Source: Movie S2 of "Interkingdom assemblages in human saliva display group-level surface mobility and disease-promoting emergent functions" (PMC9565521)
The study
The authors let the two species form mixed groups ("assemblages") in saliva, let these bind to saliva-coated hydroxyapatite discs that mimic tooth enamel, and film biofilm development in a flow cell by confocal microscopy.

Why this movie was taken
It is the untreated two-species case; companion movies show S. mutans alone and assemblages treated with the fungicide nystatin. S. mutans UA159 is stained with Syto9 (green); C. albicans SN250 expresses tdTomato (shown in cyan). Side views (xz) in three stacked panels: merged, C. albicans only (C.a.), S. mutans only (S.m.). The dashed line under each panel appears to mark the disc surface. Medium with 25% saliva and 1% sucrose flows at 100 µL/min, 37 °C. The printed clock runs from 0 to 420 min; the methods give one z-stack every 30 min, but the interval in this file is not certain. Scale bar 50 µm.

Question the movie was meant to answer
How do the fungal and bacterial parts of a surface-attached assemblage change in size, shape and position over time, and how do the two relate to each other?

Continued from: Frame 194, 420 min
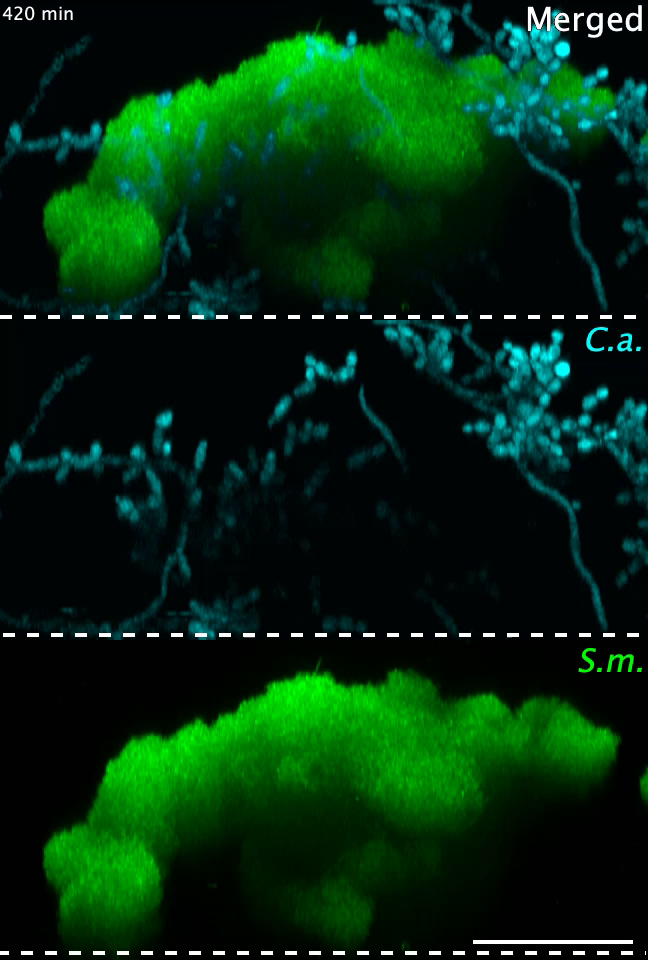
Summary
*C. albicans* works as a growing scaffold and *S. mutans* as its bound, expanding cargo. At 0 min a compact lattice of yeast and short filaments, about 57 µm wide and 35 µm tall, touches the disc and holds most of the bacteria above it. By 60 min, hyphae lengthening beneath the cluster raise it to about 80 µm, probably by pushing against the disc. By 90 min it leans over on anchored hyphae, its bacteria still attached and roughly doubled in side-view area.

From about 90 to 180 min, *S. mutans* clusters clearly enlarge in place, probably by division plus unstained glucan matrix. By 270 min they are merging into one canopy. Meanwhile the fungal crown keeps extending and moving outward, carrying bacteria, while some hyphae reach disc level by growth and others by sagging, and lateral rounded cells multiply. At 420 min the bacteria span about 180 µm and the span has not levelled off. Sucrose-derived glucans made by GtfB bound to fungal mannans, known from other work (PMC5472321), could hold the partners together here.

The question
The movie answers this clearly for one assemblage's visible size, shape and position. The *S. mutans* span grows from about 56 µm (0 min) to 71 (90), 137 (330), 165 (390) and 180 µm (420), changing from two clusters to one arched canopy, and its centre moves almost 40 µm sideways and about 34 µm up. *C. albicans* changes from a compact lattice to a raised, leaning network extending beyond the bacteria. Transport dominates early displacement, but bacteria enlarge from the first hour; later expansion combines both.

The companion movies support dependence on fungal growth for movement, not for bacterial growth. *S. mutans* alone enlarges about 12-fold in side-view area by 420 min, much as here, yet stays centred where it began, on the disc. With nystatin the fungus scarcely extends, and bacteria grow into a large mound that does not shift sideways. Each condition shows one assemblage. Side views miss the third dimension, and shading plus general dimming of the fungal signal hide the late interior.

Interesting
1. The fungus lifts its cargo while the cargo is still small (0–60 min). Hyphal elongation could be a means of collective transport. The lift is certain and absent without hyphal growth in the companions; pushing is likely, but flow could contribute, and the top rises faster than single hyphae usually extend. Stopping or reversing flow and using filamentation-defective *C. albicans* would test this.

2. Mostly smooth filaments at 90 min give way to crown hyphae bearing clusters of rounded cells by 330–420 min. These are probably lateral yeast, which other biofilms release as dispersing cells (PMC6106089). I am fairly sure of the shapes, not of their role; no release is visible. Yeast- and hypha-specific reporters, fungus-only controls and counts of released cells would help.

3. The side bacterial cluster's main block widens from about 16 µm (90 min) to 36 µm (420 min) as rounded lobes, while nearby disc stays largely bare; with nystatin a thin bacterial layer does form on the disc. Matrix may keep daughter cells together. Confinement is moderately certain; its cause is a guess. Labelled glucan, *gtf* mutants and glucan-degrading enzymes could test it.

